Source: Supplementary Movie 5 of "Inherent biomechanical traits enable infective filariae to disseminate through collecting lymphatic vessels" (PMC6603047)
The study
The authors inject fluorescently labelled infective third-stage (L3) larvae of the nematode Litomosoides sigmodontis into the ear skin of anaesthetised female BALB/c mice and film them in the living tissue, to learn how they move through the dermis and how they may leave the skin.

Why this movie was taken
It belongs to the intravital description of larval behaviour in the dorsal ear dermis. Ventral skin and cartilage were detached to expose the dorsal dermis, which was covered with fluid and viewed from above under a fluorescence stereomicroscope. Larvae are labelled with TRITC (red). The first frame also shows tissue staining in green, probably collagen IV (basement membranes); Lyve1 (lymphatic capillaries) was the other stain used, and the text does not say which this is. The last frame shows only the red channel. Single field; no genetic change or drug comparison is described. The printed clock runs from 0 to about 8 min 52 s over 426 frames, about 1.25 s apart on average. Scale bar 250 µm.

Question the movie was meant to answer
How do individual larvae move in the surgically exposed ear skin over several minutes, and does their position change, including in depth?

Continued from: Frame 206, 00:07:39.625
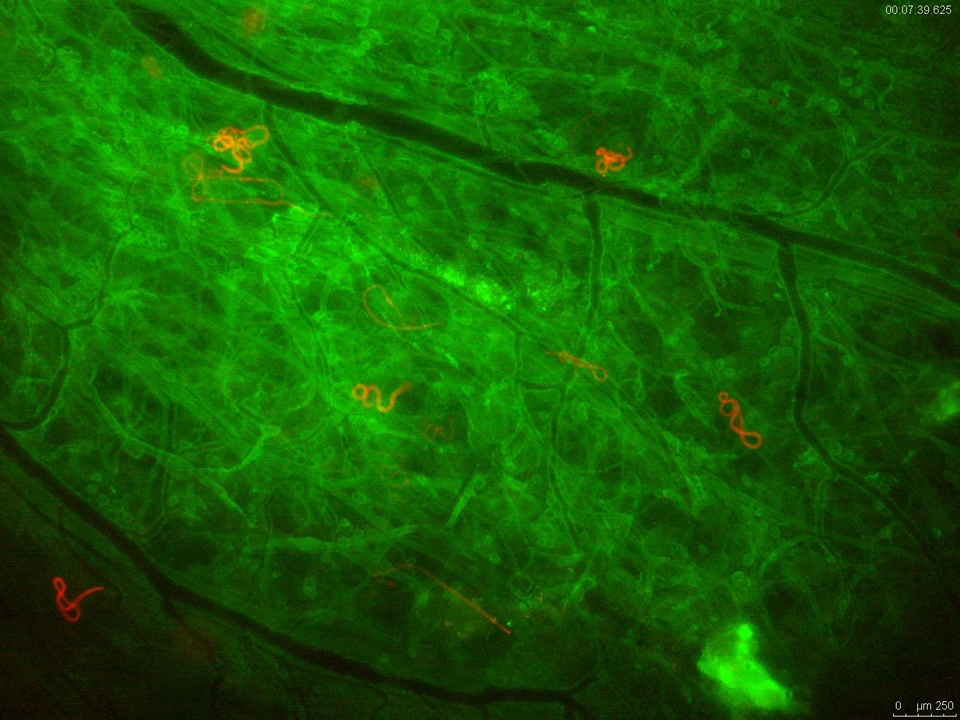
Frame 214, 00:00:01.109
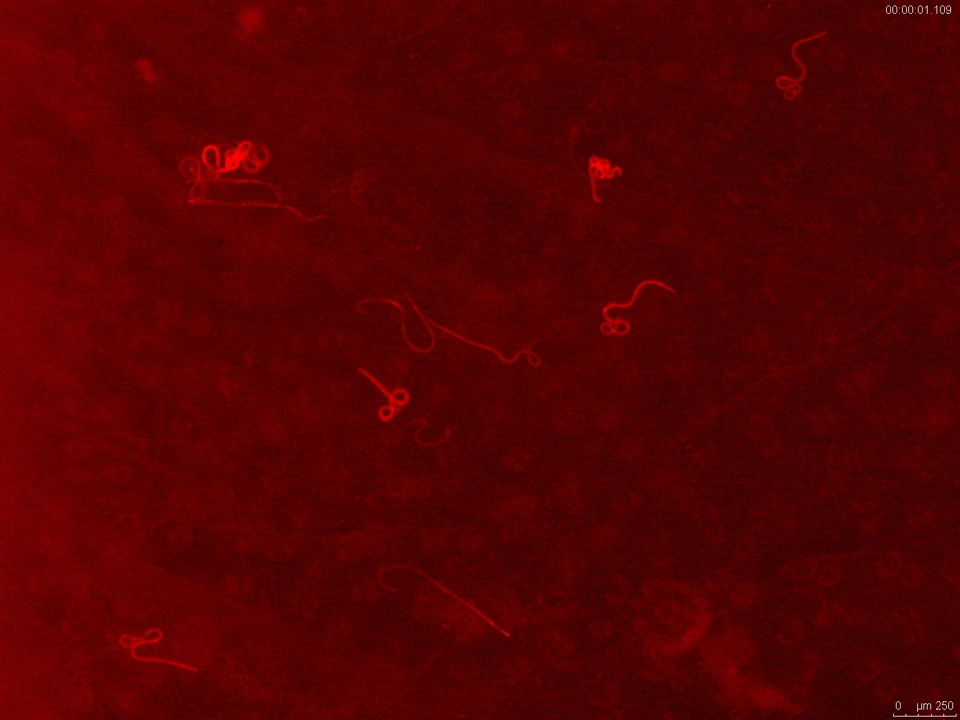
Until 8 min 50 s the larvae keep bending without leaving their neighbourhoods. The right-hand larva pushes a straight end away from its coil, then folds up within about 0.1 mm of its start. The lower-left larva briefly coils at both ends at once, so coiling is not tied to head or tail. The central larva straightens obliquely from its junction and gathers again. A larva's curved body briefly re-enters at the upper-right edge, supporting sideways exit there rather than a dive.

The clock then restarts with TRITC alone, and every larva lies exactly as it did at the very beginning: the upper-right larva is back in the field and the right-hand one about 0.7 mm away. This is the start of the same recording shown without its counterstain, so the new positions are not the next movement and say nothing about a return.

Without the counterstain the straight lower body plainly ends in a hook, with its shape unchanged, so it is probably an inactive larva. Dim larvae look clearer only because nothing covers them, so this shows no depth change.

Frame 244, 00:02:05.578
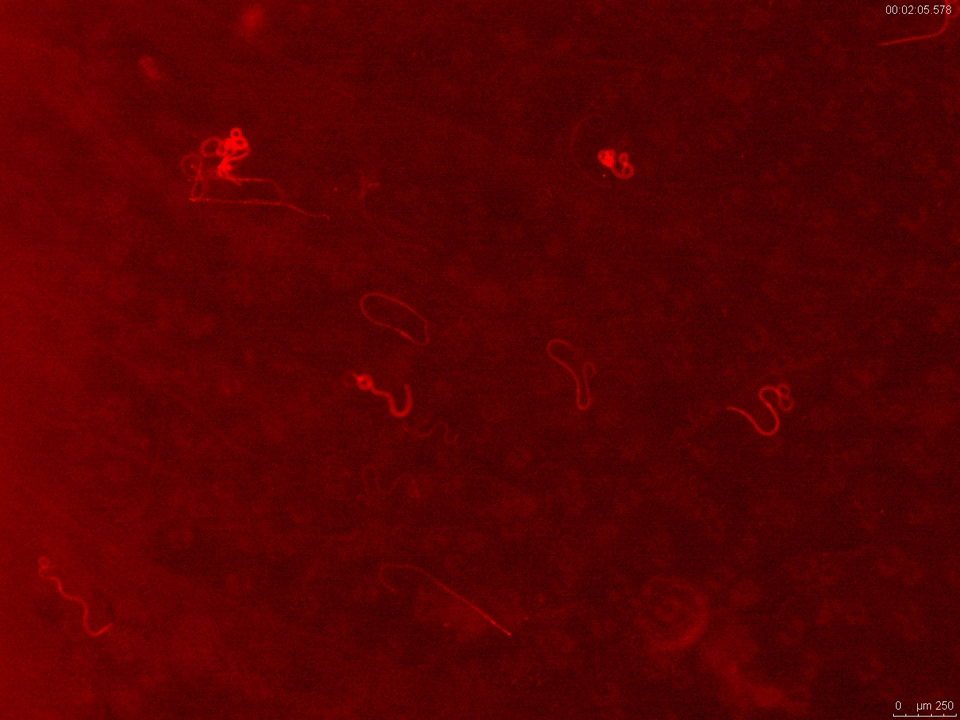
The same bout of larval activity replays with TRITC alone: travel, turns and timing match the first two minutes, so this is not independent evidence. The right-hand larva ends about 0.7 mm from its start, though most of that shift comes early; later it swings its straight end to a new heading every two seconds or so. The upper-right larva moves inward, turns and exits sideways at the field edge, where part of it later reappears, and another larva pushes in twice at the lower edge before withdrawing. The lower-left larva stays near its start for two minutes, then covers about 0.5 mm in four seconds before re-extending, so travel comes in bursts, perhaps when its bends find purchase.

The hooked straight body and the faint angular outline keep their shape, strengthening the case for inactive larvae. Without the counterstain, dim larvae are easily traced bending: one above the centre-left larva and two below it. One faint body becomes longer and clearer between the upper-left and centre-left larvae; this could be unfolding or a small rise, so depth change remains unproven.

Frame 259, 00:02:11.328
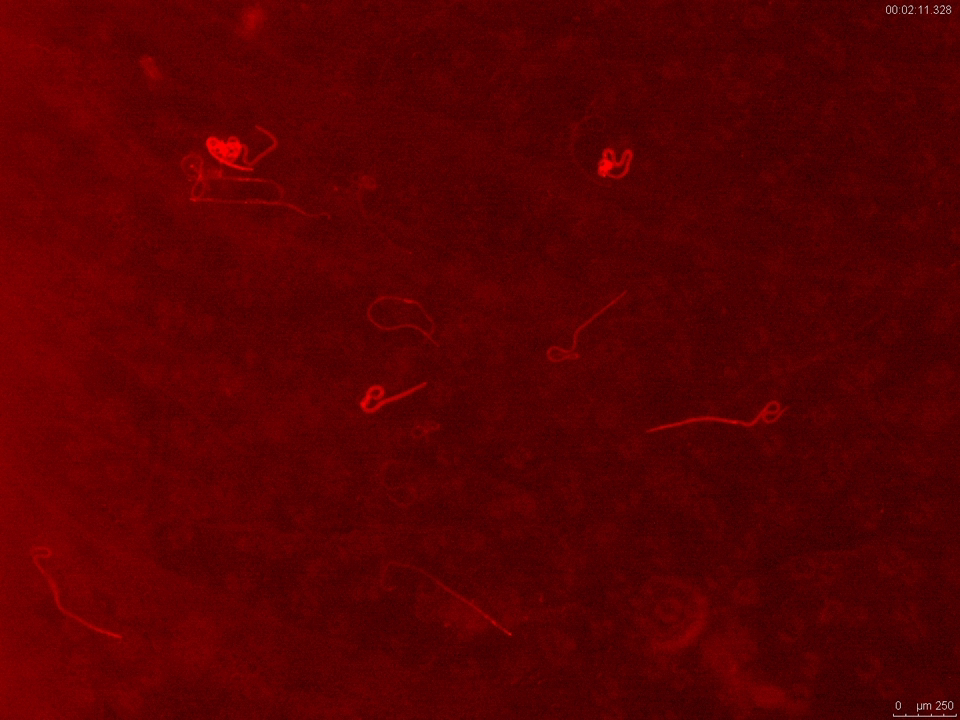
The larvae replay a stretch already described, working hard for little travel, and TRITC alone makes the division of labour within a body clearer. The central larva keeps one half straight on an oblique line while the other half stretches, bends and coils; over about four seconds the straight end creeps roughly 0.15 mm along its own axis. The bending half probably pushes against matrix while the straight half slides, which fits a loose path better than a fixed hold.

The right-hand larva swings its free end through widely different headings and finishes stretched out, but its coil shifts by less than 0.1 mm. Up to this point its progress is mostly reach.

The lower-left larva bunches and re-extends in place, and the centre-left larva repeatedly refolds. The upper-right larva writhes across the field edge and exits sideways. The faint body I thought might have risen becomes indistinct again, so it shows no lasting depth change.

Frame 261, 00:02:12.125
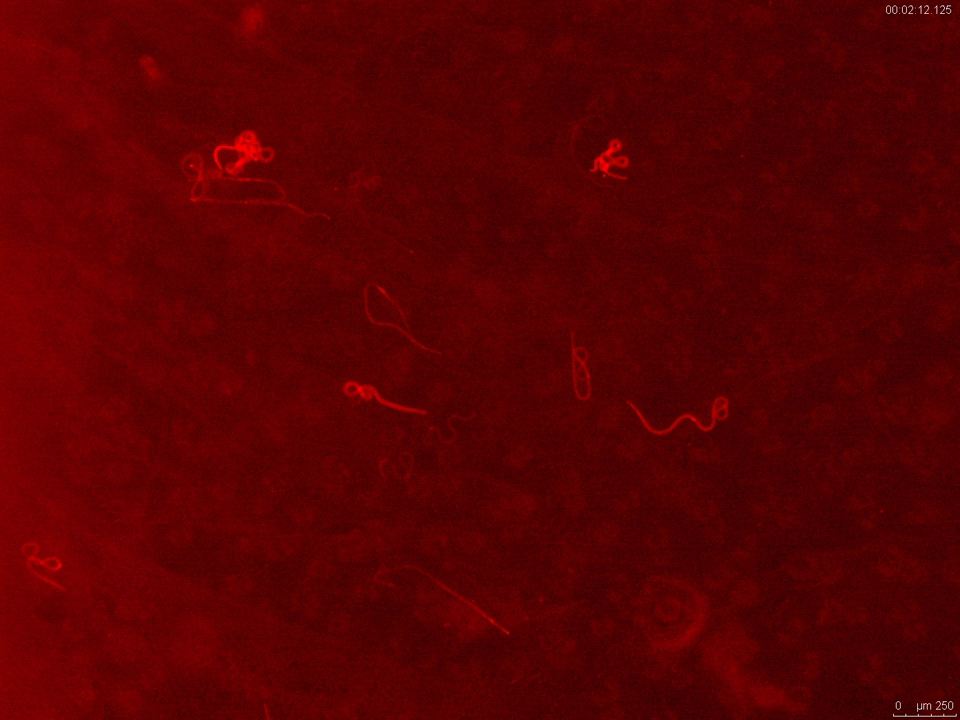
The right-hand larva takes a real step by pulling its body toward its extended end, a gain the others' bending does not achieve. In the first 0.4 s that end stays nearly in place while the coil is drawn about 0.2 mm toward it. The body then opens into a chain of bends and the end advances about 0.1 mm, while the coil holds position. The leading and trailing parts thus seem to grip alternately, probably through changing contact with the matrix.

The lower-left larva instead withdraws one end about 0.3 mm toward the field edge, bunching without advancing the other. The central larva barely changes at first, then folds into a narrow loop and loses its oblique straight half within 0.4 s, so I overstated that line as a path guiding it.

The centre-left larva balls up and re-extends within 0.8 s, and the dim larva below it uncoils without clear evidence of rising. A short body segment at the lower field edge is probably another larva entering sideways.

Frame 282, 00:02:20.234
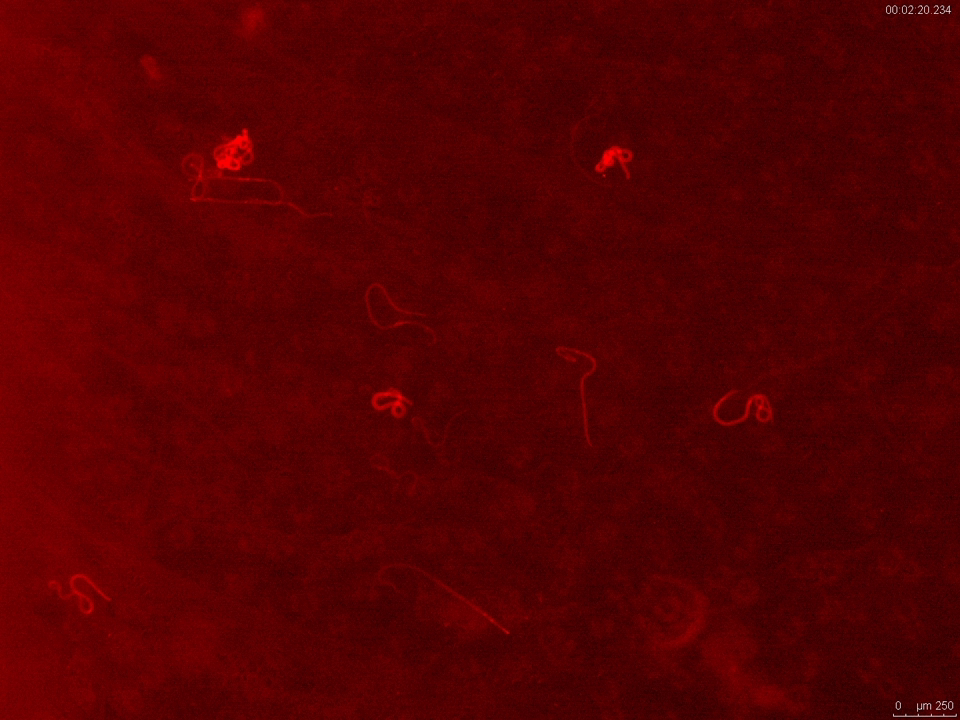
The larvae keep resetting themselves, so a step gained in one second is spent in the next few. The right-hand larva undoes the step I just described: it swings its free end away from the central larva, draws its coil about 0.3 mm until the end touches the branch vessel, then folds and points back, finishing some 0.2 mm from its start. Without a stable heading, good grip is wasted.

The central larva pivots about its junction, extending obliquely, sideways and then away within eight seconds, so a loose hold fits better than one guiding path. The lower-left larva alternates a full stretch with a tight ball, gaining under 0.2 mm.

The dim larva above the centre-left one is just as busy, passing from an S-bend to a loop with a straight tail, an open arc and a loop again without leaving its place. If it lies deeper, the matrix there still lets it bend freely.

Part of the centre-left larva blurs briefly beside a sharp coil, then the body is sharp again. That may be a tilt out of focus or fast motion, and it leaves no lasting depth change.

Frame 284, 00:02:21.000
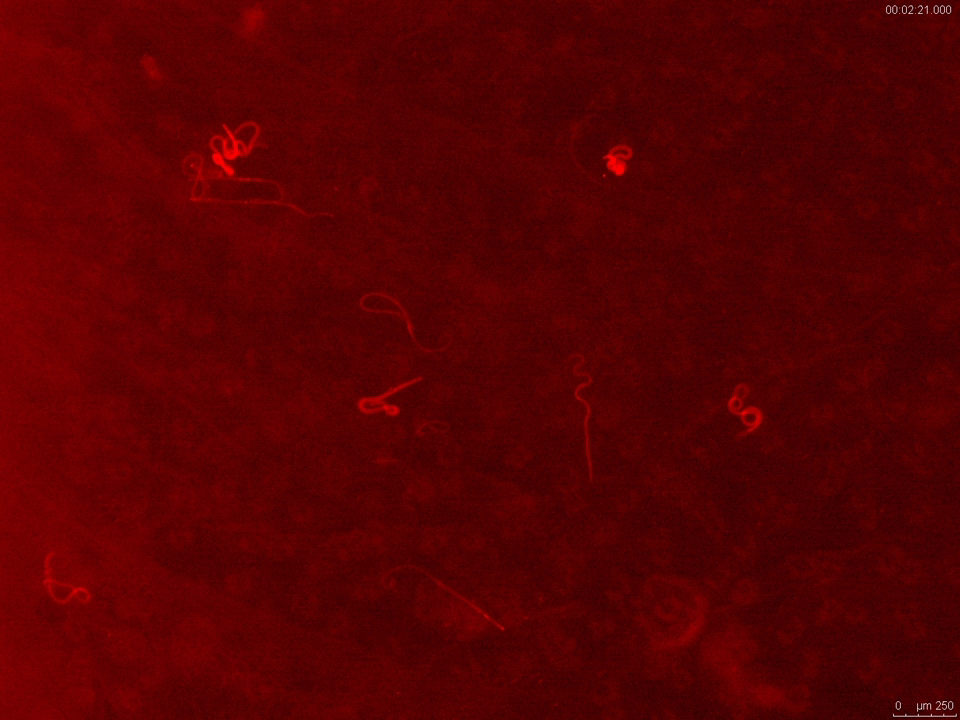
Most larvae keep folding and unfolding in place, but the central one turns unfolding into reach. In the first 0.4 s its hook opens beside the junction and its straight end slides about 0.1 mm away along its own axis, so the opening bend probably pays out body length. The rear then throws a chain of tight waves, yet the end barely advances, suggesting those waves slip or have not gained a push. This lengthwise slide revives the idea of a compliant path, alongside a loose hold.

The right-hand larva extends an end, then rolls up with almost no net shift. The centre-left larva does the reverse, going from a double coil to a 0.2 mm straight reach. The lower-left larva uncoils slightly nearer the field edge.

The dim larva above the centre-left one narrows and turns its loop. The two fainter larvae below stay traceable throughout, and their apparent flicker is weak signal against the background rather than movement in depth.

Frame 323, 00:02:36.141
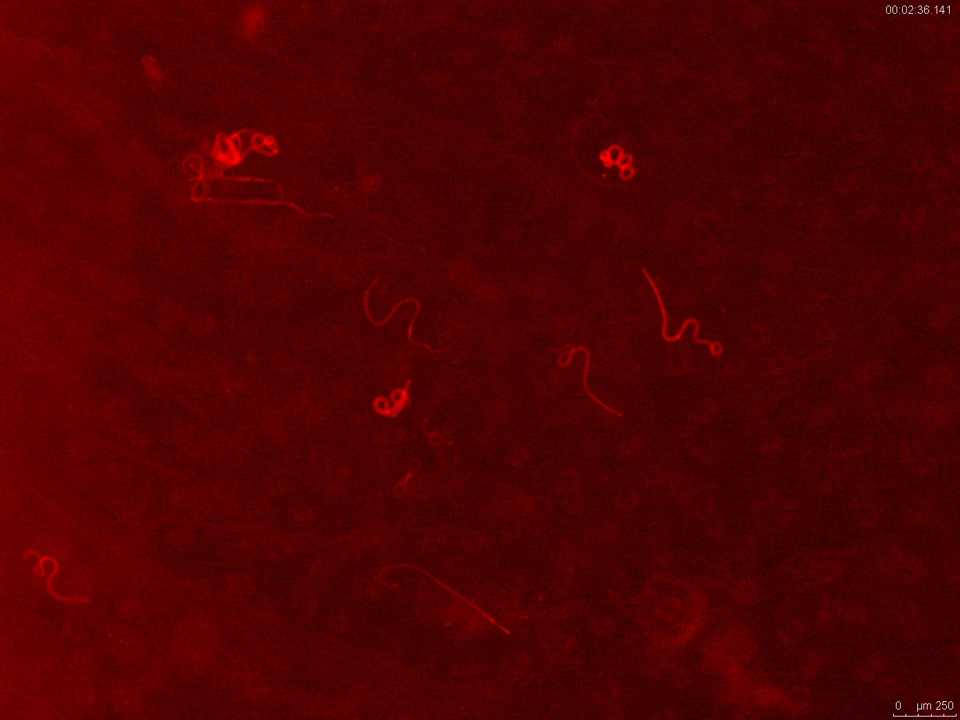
The right-hand larva gains ground by reaching first and then gathering its body up behind. From a tight ball its straight end shoots toward the main vessel while its loop lags, the body opens into a chain of bends, and the loop is then drawn up near that end. This is the run already described: about 0.4 mm in little over two seconds. For the next ten seconds or so it makes bends just as strong, repeatedly redirecting its ends with little net travel. Probably the leading part gripped matrix during the burst, and grip or coordination then failed.

The central larva sweeps sideways, extends obliquely, shortens and re-extends obliquely, always from the junction, which again favours a loose hold. The lower-left larva stretches and bunches in place.

The dim larva above the centre-left one opens its loop into a wave, so it too keeps bending freely. It stays dim, and the two fainter larvae below keep bending in their places without lasting sharpening, so no depth change appears.

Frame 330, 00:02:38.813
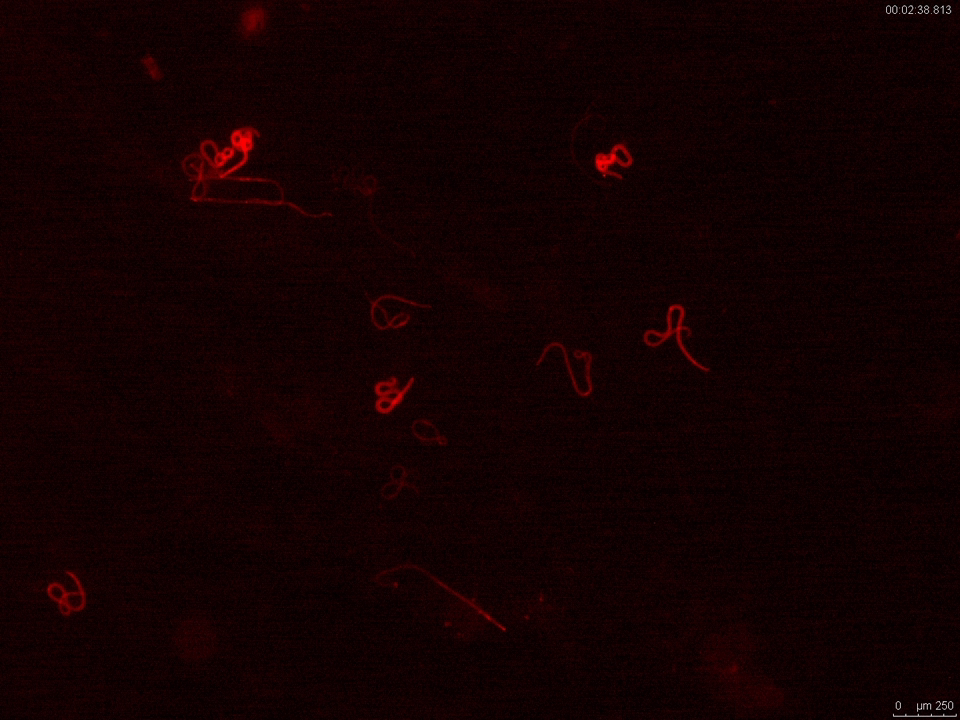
The larvae keep the same coil-and-extend cycle, and TRITC alone shows that dim larvae work about as fast as bright ones. The dim larva above the centre-left one goes from a wave to a loop, a narrow hairpin, a bunch and an open loop in 2.7 s, staying near its place. If it lies deeper, the tissue there still leaves its muscles free to bend the body.

The central larva holds its oblique extension for about two seconds, gathers beside the junction within 0.4 s, then reaches out on the opposite side. Sustained bending and sudden release can thus alternate, but the body shifts little. The right-hand larva folds up its reach toward the main vessel and ends with an end pointing away; the centre-left and lower-left larvae uncoil and recoil within about 0.1 mm.

The two fainter larvae below are visible before as well as after the background haze drops, in a single step across the whole field. Their gain in clarity therefore reports the haze and not a rise.

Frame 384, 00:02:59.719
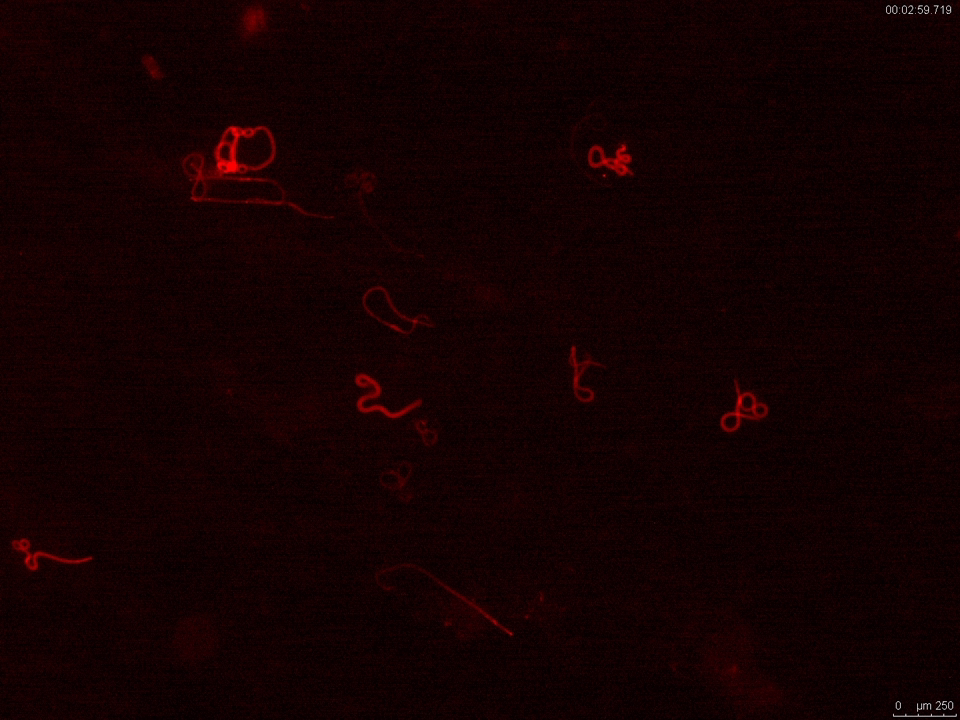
The right-hand larva again travels by reaching and then gathering its body up behind. For seven seconds its loop hardly advances while its straight end swings around. Then, within about 1.5 s, the loop moves 0.3 to 0.4 mm to near where that end had reached, and about three seconds later a second pull brings it another 0.25 mm to the branch vessel, so the approach is made of bursts. It next stretches into a chain of bends with its end across the vessel. That end is then drawn back and swung along the near side until it points the way the larva came, while the coil stays beside the vessel. The larva thus reverses by folding its free end round.

The lower-left larva moves its coil to the field-edge side largely by reshaping, and the central larva extends early and late along nearly the same oblique line and to the opposite side between, favouring loose hold.

A faint larva between the upper-left and centre-left ones reworks only one end while its tail keeps its line, so part of it may be held in matrix. Its persistence without brightening shows no clear rise.

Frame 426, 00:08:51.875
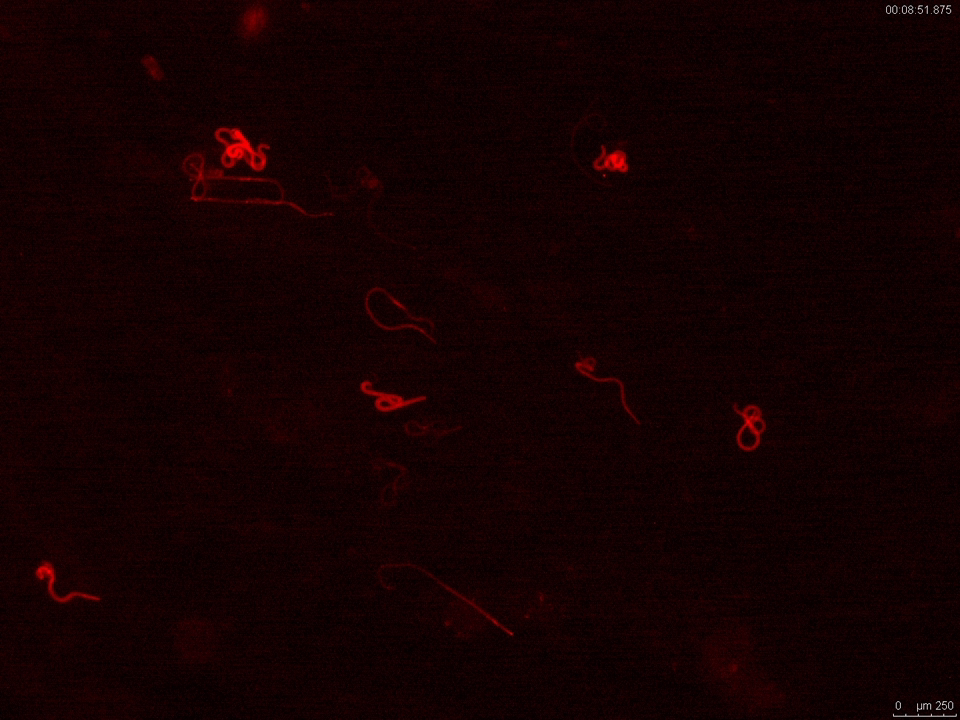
The larvae stay active for nearly six more minutes but mostly remain in their neighbourhoods, so weak net travel is not simple exhaustion. The right-hand larva repeatedly coils and extends, ending under 0.1 mm from its start. The central larva extends obliquely from the junction, spends time on the opposite side, then returns to almost the same oblique line, again favouring a loose hold or compliant path.

The lower-left larva recoils from its reach toward the field edge within two seconds, back to where it had been a few seconds before, then bunches and re-extends there; it too is resident.

The dim larva above the centre-left one moves its main bend to the opposite end of its space, then back to almost its starting loop, so its matrix does not rigidly confine it.

The hooked body and angular outline stay fixed, as expected of inactive larvae. Faint bodies reshape without lasting sharpening. The film therefore shows bursts of sideways travel amid long local writhing, but cannot establish movement in depth or vessel entry.

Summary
Infective *Litomosoides* larvae bend by contracting longitudinal muscle against a pressurised body and elastic cuticle, and need surrounding matrix to push on. Between 0:00 and about 2:12 several travelled: the right-hand larva ended 0.5 to 0.7 mm from its start, the lower-left one shifted roughly 0.4 mm, the central one moved nearly 0.5 mm to a vessel junction, and the upper-right one left sideways. The coil beside the main vessel and the centre-left larva stayed near their places. From 1:58 to 3:02 larvae rebuilt their postures in under half a second, but extension was usually cancelled by recoiling. Travel came in bursts, as when the right-hand larva reached out and gathered its body behind, gaining about 0.4 mm in little over two seconds. By 8:51 the tracked larvae were still bending but remained near their 2:20 positions. Poor grip, uncoordinated bends and unstable headings probably limit progress more than muscle power. The second half replays the same recording with TRITC alone, so it is not independent evidence.

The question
The movie answers this partly. It clearly shows larvae coiling, extending, reversing and sometimes travelling sideways. Comparing 0:00 with 2:20 shows early displacement, whereas 2:20, 7:40 and 8:51 show mostly local residence. Only between 1:58 and 3:02 are frames close enough, about 0.4 s apart, to show the bursts; before and after, at ten-second spacing, brief excursions cannot be excluded. Even the close spacing is too slow to follow a bending wave along a body.

Depth is not established. Dim larvae, probably deeper, stayed dim but kept bending; their one clear gain in visibility came when background haze dropped across the whole field. The larva that crossed the main vessel did not dim over it, which favours passing above, but a view from above cannot settle this or exclude entry elsewhere. Opened skin, fluid, anaesthesia and excitation light may also alter behaviour.

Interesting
1. Several larvae travelled early, then showed little net displacement although they remained active and still made short runs. They may have settled into a searching state, or be trapped in a loosened pocket or surface fluid; larvae laid on exposed dermis probe it without entering (PMC6978462). Cooling could contribute, and so could light, because close-spaced imaging began at 1:58 and labelled larvae are light-sensitive. I am fairly sure of the pattern in these few larvae, unsure of the cause. Continuous tracking at controlled temperature and varied light dose, in exposed and intact ears, would test it.

2. Either end can coil, sometimes both together, and the centre-left larva coiled and extended every 1.2 to 1.5 s for a few seconds, though this rhythm did not last. Whether opposing muscle bands switch without a travelling wave is open, because each frame shows a new posture. I am confident of the postures, not of the mechanism. Head-marked larvae, filmed fast with curvature mapped along the body in gels of known stiffness, would separate poor coordination from poor grip.

3. A hooked body and an angular outline keep their shape beside active larvae throughout. They may be dead, injured or paralysed larvae; the outline could also be label residue. I am moderately sure the hooked body is an inactive larva, less so the outline. Viability dye, and imaging of host immune cells, could show whether injection or attack stopped them.

